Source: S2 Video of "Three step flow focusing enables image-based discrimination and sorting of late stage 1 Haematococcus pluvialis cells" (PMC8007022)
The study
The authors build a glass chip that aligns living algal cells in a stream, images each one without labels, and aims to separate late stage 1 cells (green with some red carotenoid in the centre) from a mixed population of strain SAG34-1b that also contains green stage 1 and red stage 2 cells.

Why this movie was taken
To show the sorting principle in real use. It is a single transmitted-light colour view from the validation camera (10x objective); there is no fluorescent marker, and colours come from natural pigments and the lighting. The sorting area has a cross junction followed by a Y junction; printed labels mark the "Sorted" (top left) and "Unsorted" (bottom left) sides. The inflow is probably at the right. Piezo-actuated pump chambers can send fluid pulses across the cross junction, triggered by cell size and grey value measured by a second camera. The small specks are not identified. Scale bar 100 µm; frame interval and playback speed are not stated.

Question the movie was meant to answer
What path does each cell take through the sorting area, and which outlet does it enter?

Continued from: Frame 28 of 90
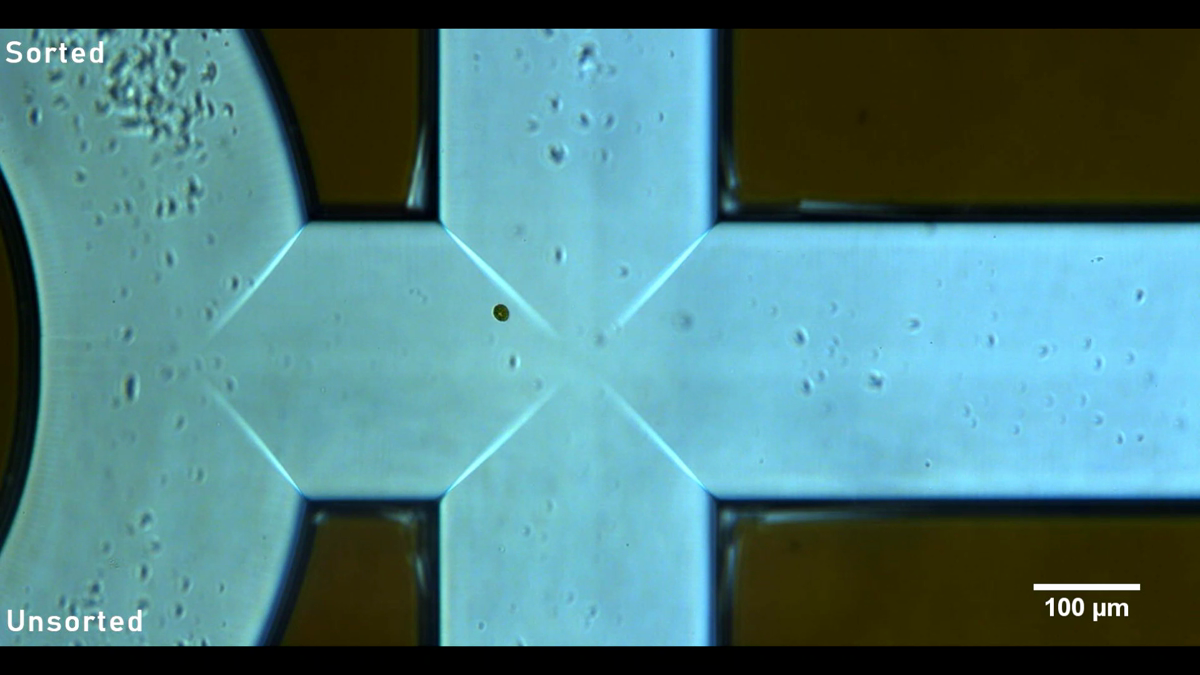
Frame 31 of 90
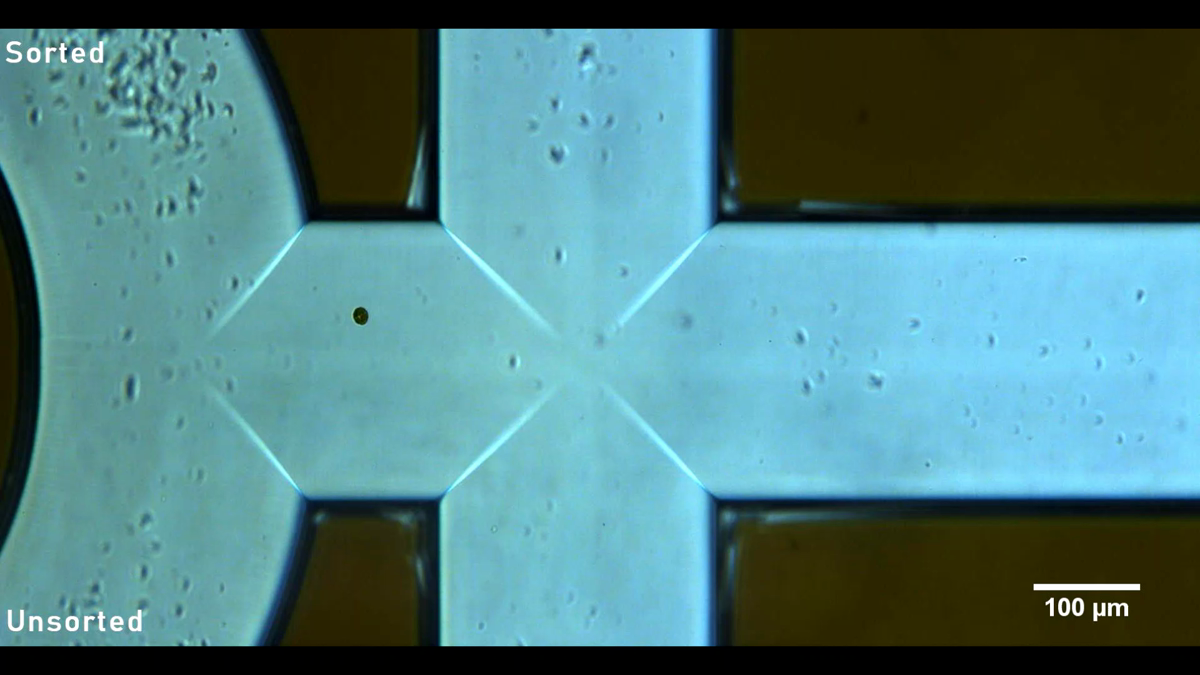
The third *Haematococcus* cell has outrun the pulse, which is still acting behind it. The cell moved about 135 µm forward, out of the cross junction, and only some 3 µm back toward the midline, leaving it roughly 42 µm to the Sorted side and some 50 µm short of where the channel opens into the Y junction. Meanwhile both specks in the Unsorted-side arm moved about 19 µm farther toward the junction; one is on the inflow side of the arm, where fluid drifted outward before the pulse, so the push had not ended.

Between the channel walls the cross-flow no longer reaches the cell. At this scale viscosity stops sideways motion almost at once, so the cell keeps its new streamline. The undiverted second cell made a similar small inward drift here, as expected from reconverging streamlines. A pulse outlasting the target's passage could also divert any cell close behind, but none follows.

An offset of about 20 µm sent the second cell to its outlet, so this one will probably enter the Sorted branch. Its centre now looks browner than its green rim, which fits central carotenoid without proving the stage.

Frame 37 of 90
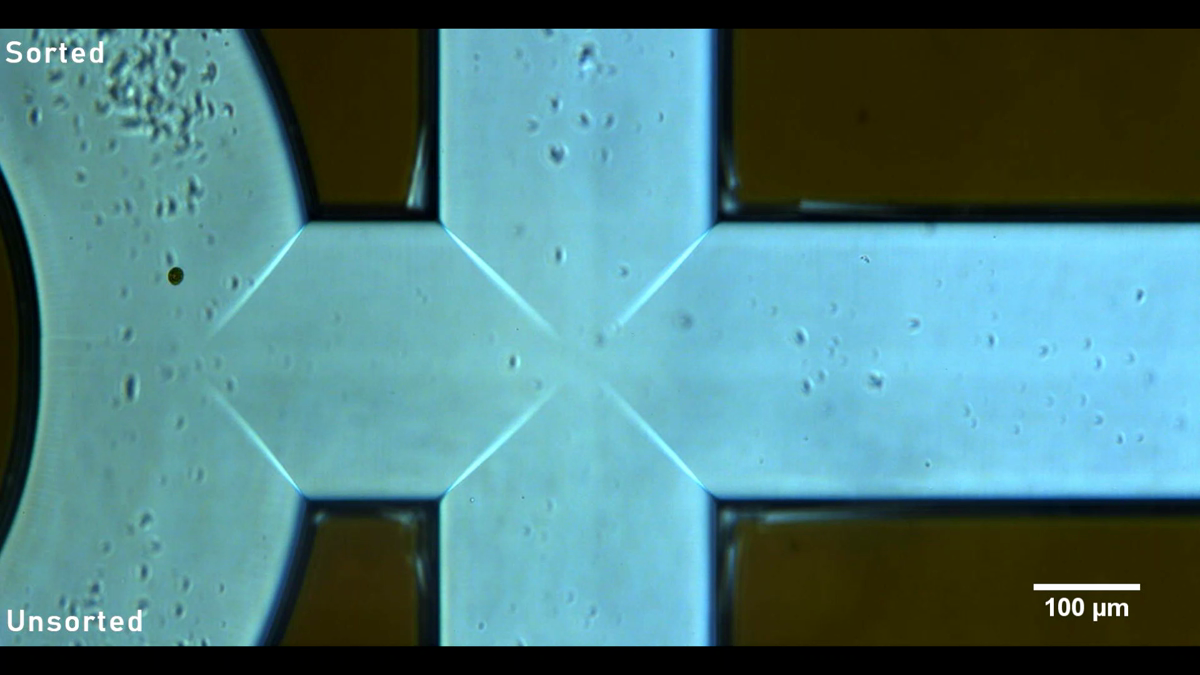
The flow at the Y junction is now carrying the third *Haematococcus* cell toward the Sorted outlet, turning the pulse's small shift into a choice of branch. The cell moved about 170 µm forward and from roughly 42 to 80 µm off the midline, with most of the sideways motion in the second half, well beyond the cross junction. Dividing streamlines explain this turn, which mirrors the second cell's on the other side. Behind it the pulse is dying away: near-midline specks in the junction still shifted about 15 µm toward the Sorted side in the first half, but in the second half these specks turned back toward the midline. The outlet is nearly settled, though the cell has not left view.

The cell slowed from about 120 µm to 60 µm per half interval. A speck near the inflow wall kept a steady pace, so the slowing is local to the Y junction. The second cell turned faster despite a smaller offset, which weakens my earlier idea that offset set its speed; depth in the channel may matter.

The cell has a brown centre inside a green rim, as a late stage 1 cell should, but colour this faint is only suggestive.

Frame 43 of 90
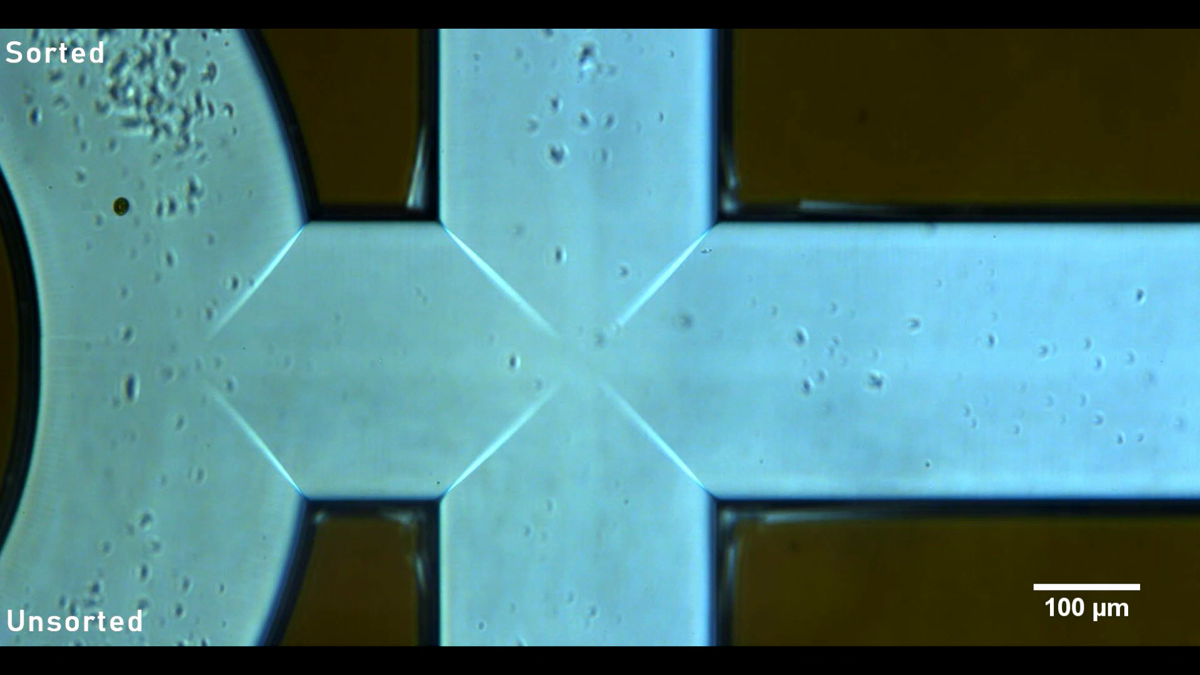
The third *Haematococcus* cell is entering the Sorted branch, so the shift given by the pulse has now all but settled its outlet. The cell moved about 85 µm, in two equal halves, and its path bent toward the branch axis, taking it to roughly 145 µm off the midline. That smooth turn fits passive transport along curving streamlines.

Back at the cross junction the fluid may now be returning: specks just on the Sorted side of the midline moved about 15 µm toward the Unsorted side, and one on the other side was carried about 45 µm toward the Unsorted-side arm. A refilling pump chamber would do this, though spreading and reconverging streamlines contribute. The cell is too far downstream to be pulled back.

The cell moves at about half its previous average speed, and more slowly than either of the other two did on the Unsorted side. Depth now looks a weaker explanation, because this cell and the second travelled equally fast in the inflow. The Sorted branch may instead carry less of the stream; that remains a guess.

The cell's centre is still browner than its green rim. No other cell has entered the inflow.

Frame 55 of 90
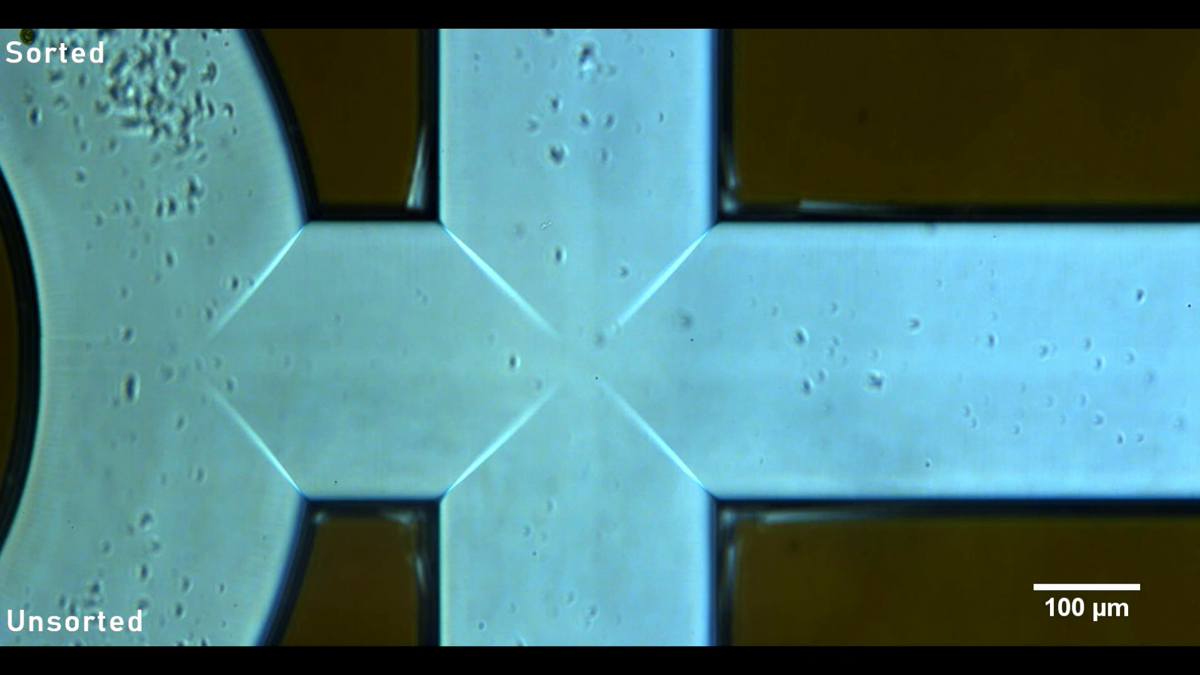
The third *Haematococcus* cell is now leaving through the Sorted branch, so the pulse at the cross junction has decided its outlet. It travelled about 185 µm along the curved branch, reaching roughly 310 µm from the inflow midline. Its steps were all close to 46 µm, with no sideways jump. That steadiness fits passive transport in a branch of nearly constant width, well after the push had ended. The cell passed the patch of immobile specks without slowing or sticking.

It was still slower than both undiverted cells on the Unsorted side. Tiny specks drifting in the Sorted branch were no faster than the cell, so its slowness belongs to the stream, which makes a smaller share of flow through this branch more plausible.

All three cells are now accounted for: two went to Unsorted and one was shifted to Sorted. The routing is clear. The chosen cell had a faint brown-red centre inside a green rim through most of its passage, which is consistent with late stage 1, but transmitted colour at this resolution cannot confirm it. No new cell has entered.

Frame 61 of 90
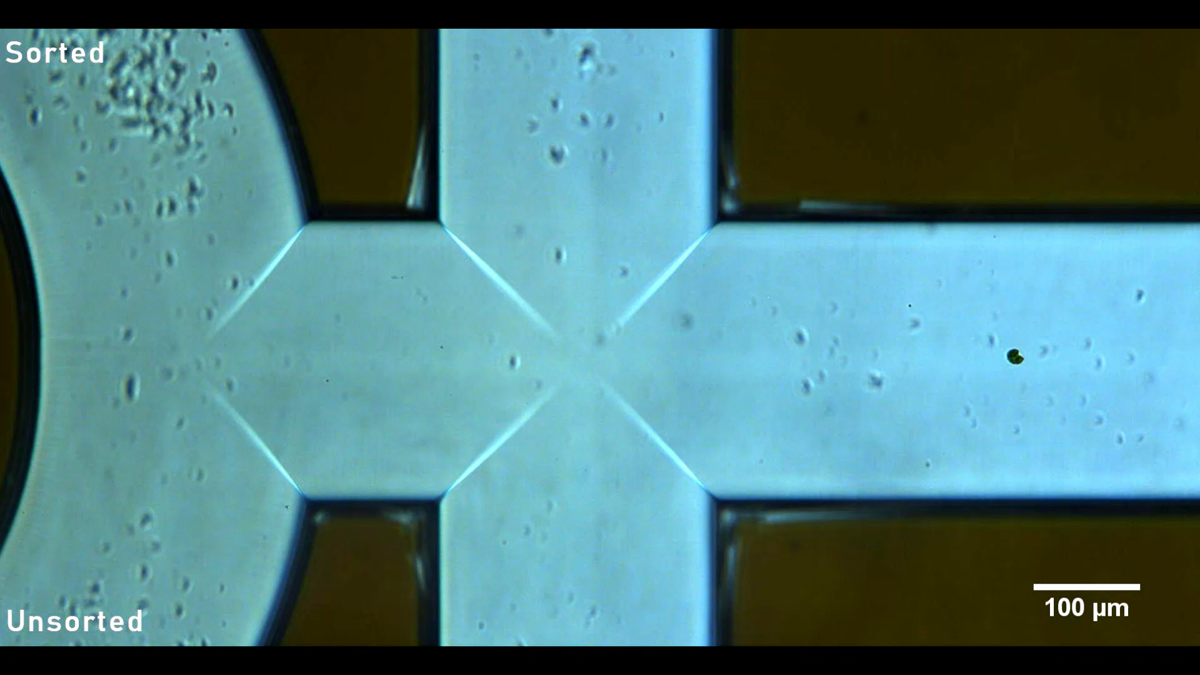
The flow has delivered a fourth *Haematococcus* cell, and the third has now left view through the Sorted branch. The new cell, about 15 µm across, moved roughly 155 µm without measurable sideways drift and is some 280 µm short of the cross junction, beyond the reach of a pulse. It travels within about 3 µm of the midline, while a tiny speck about 50 µm toward the Sorted wall covered only about 130 µm. That difference fits laminar flow, which is fastest near mid-channel, though depth could contribute.

Its interior is dark olive-green, suggesting chlorophyll dominates, with no evident red centre. A bright notch on its trailing side kept its orientation, as expected where shear is weak. The notch may be a gap in the chloroplast or refraction.

Because it approaches much as the third cell did, an undiverted passage would show where near-midline streamlines lead by default.

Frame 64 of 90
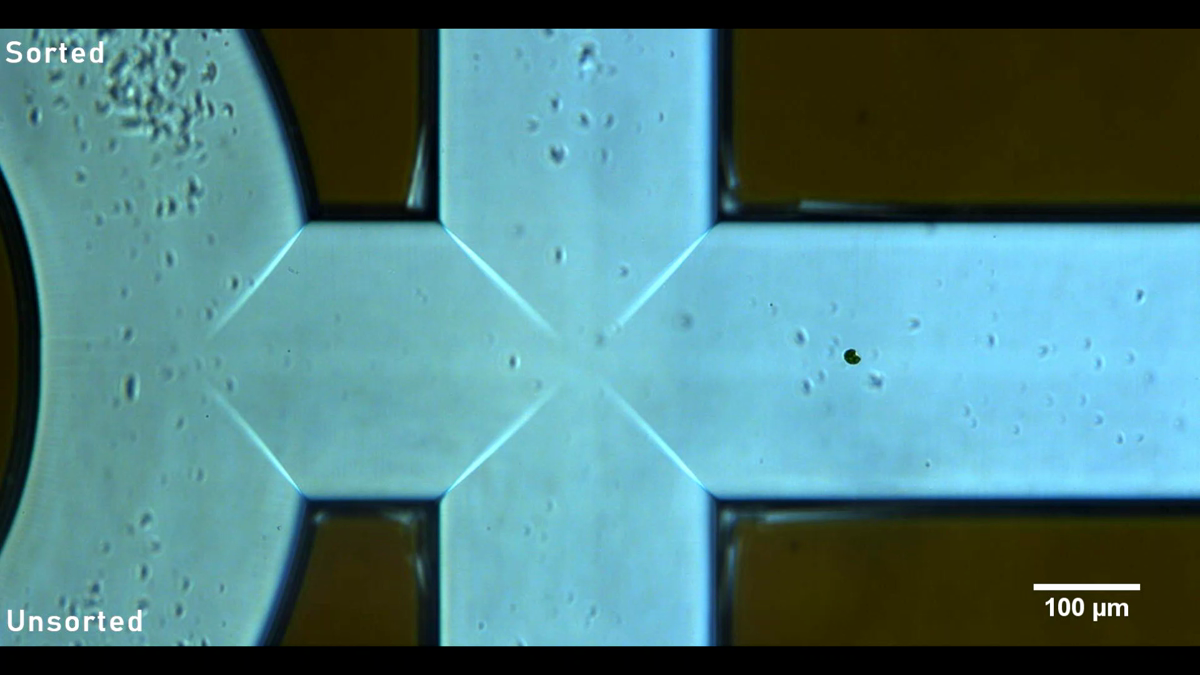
The flow is still carrying the fourth *Haematococcus* cell passively along the inflow, and nothing has yet acted on its path. It advanced about 155 µm with no measurable sideways drift, staying some 3 µm to the Sorted side of the midline and now about 125 µm short of the cross junction.

The speck about 50 µm toward the Sorted wall again lagged, covering about 130 µm. That ratio, roughly 0.83, is close to what a simple parabolic flow profile predicts for its position, so laminar flow alone can account for the cell's higher speed; depth remains uncertain.

The cell entered view nearer the midline than the third cell, which was about 7 µm off, making it a good test of the default path. Its interior is still dark olive-green, consistent with dominant chlorophyll, with no evident red centre. The bright notch remains on the trailing side, so there is little tumbling, and its nature is still unclear.

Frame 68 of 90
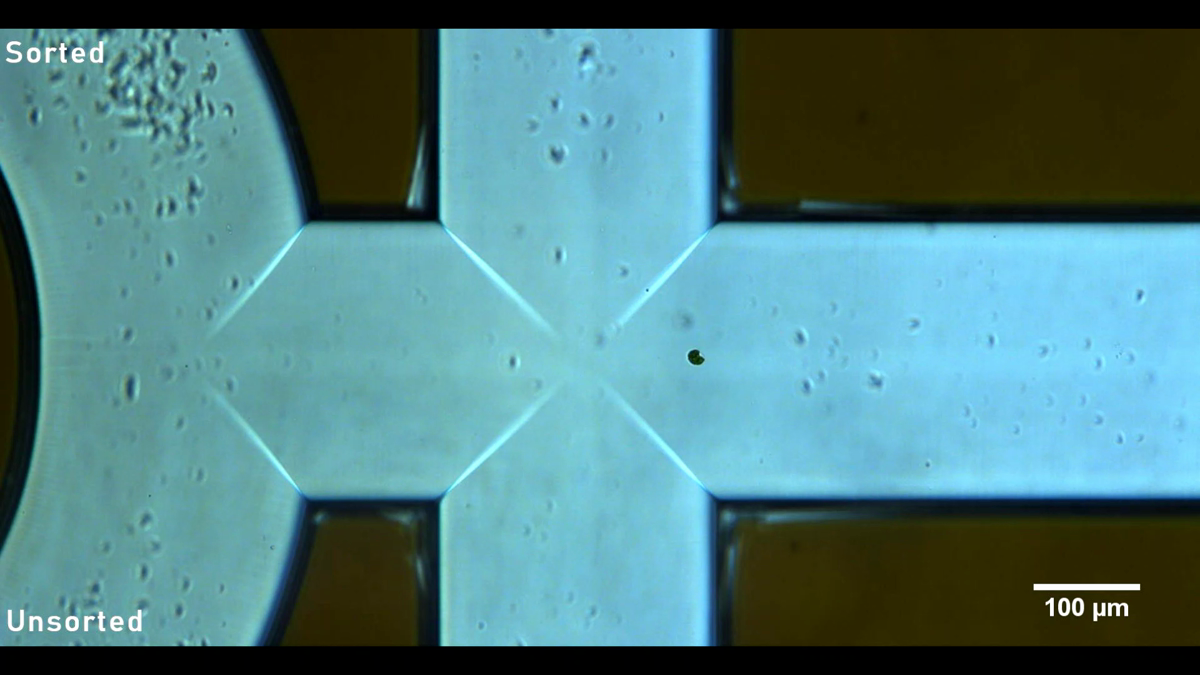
The fourth *Haematococcus* cell is just entering the cross junction and is still a passive passenger, with no pulse evident. It advanced about 150 µm with roughly 1 µm of sideways change, placing it about 20 µm inside the junction and still within a few micrometres of the midline.

The accompanying speck moved about 120 µm forward but some 15 µm toward the Sorted-side arm. A pulse strong enough to do this should have carried the cell along too, so streamlines spreading into the side-arm opening explain it better: spreading is small near the midline and larger farther out. The speck is also farther into the junction, where this effect is greater.

The cell is only at the edge of the zone where the third cell was displaced, so a later push remains possible. Its interior is still dark olive-green without an evident red centre; the trailing notch looks wider, perhaps from slight rotation.

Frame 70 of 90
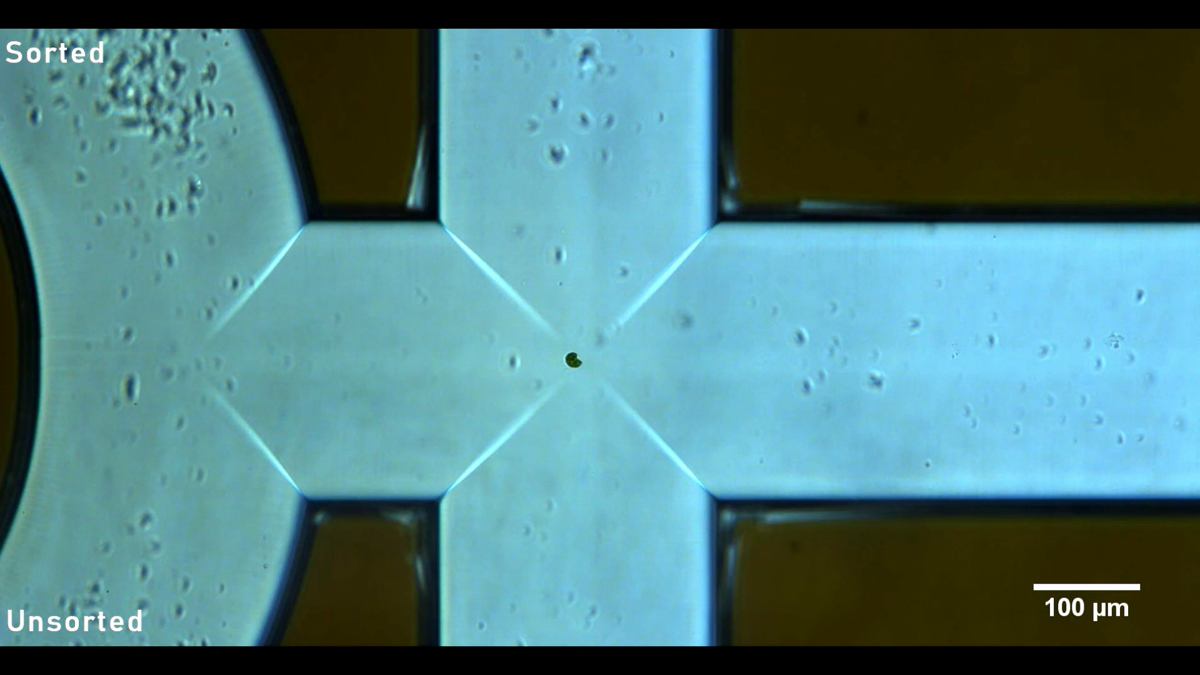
The fourth *Haematococcus* cell has reached the centre of the cross junction undiverted, so the main flow still governs its path. It moved about 115 µm forward and only 2–3 µm toward the Unsorted side, which puts it almost exactly on the midline. The third cell was already displaced by about 22 µm before it got this far into the junction.

The speck on the Sorted side drifted about 6 µm the other way, toward the side arm. Cell and speck moved apart, whereas a pulse would carry both in one direction, so this supports spreading streamlines. The speck covered only about 80 µm, falling further behind the cell, as expected where flow weakens near the mouth of a side arm.

A late push cannot be excluded, but the cell was probably not selected. On the midline, its default outlet is hard to predict. Its interior remains dark olive-green with no evident red centre, consistent with dominant chlorophyll.

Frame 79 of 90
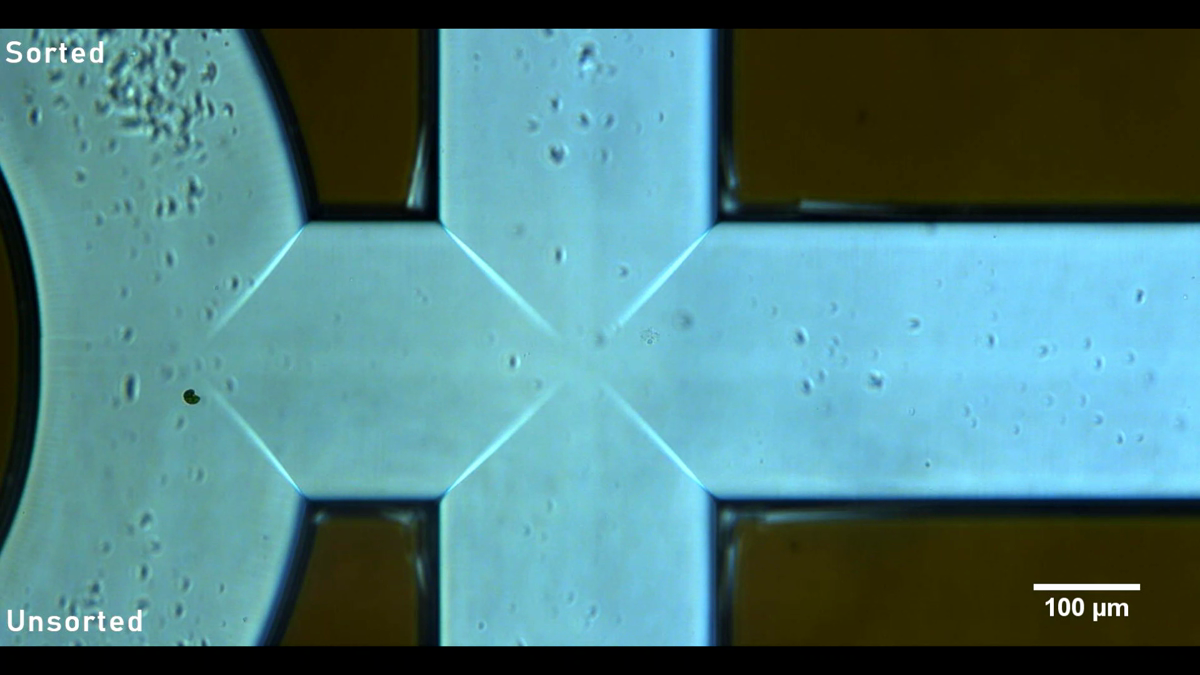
The flow is steering the fourth *Haematococcus* cell toward the Unsorted branch, and it has cleared the cross junction without a visible pulse. It moved about 360 µm forward but was still only some 6 µm off the midline just before the Y junction. The remaining 28 µm or so of sideways shift came as the streamlines divided there, as with the second cell. The accompanying speck moved about 19 µm back toward the midline on leaving the side-arm mouth while the cell shifted only about 2 µm, which fits reconverging streamlines rather than a shared push.

This is an informative default path: the cell crossed the junction almost on the midline, yet it is now about as far toward Unsorted as the second cell was on entering the Y. The dividing streamline therefore probably lies on the Sorted side, so Unsorted takes more of the stream, which supports my earlier guess. Such a bias would keep unselected cells out of the Sorted outlet.

The cell has not entered the branch yet. Its interior remains dark olive-green, with no evident red centre.

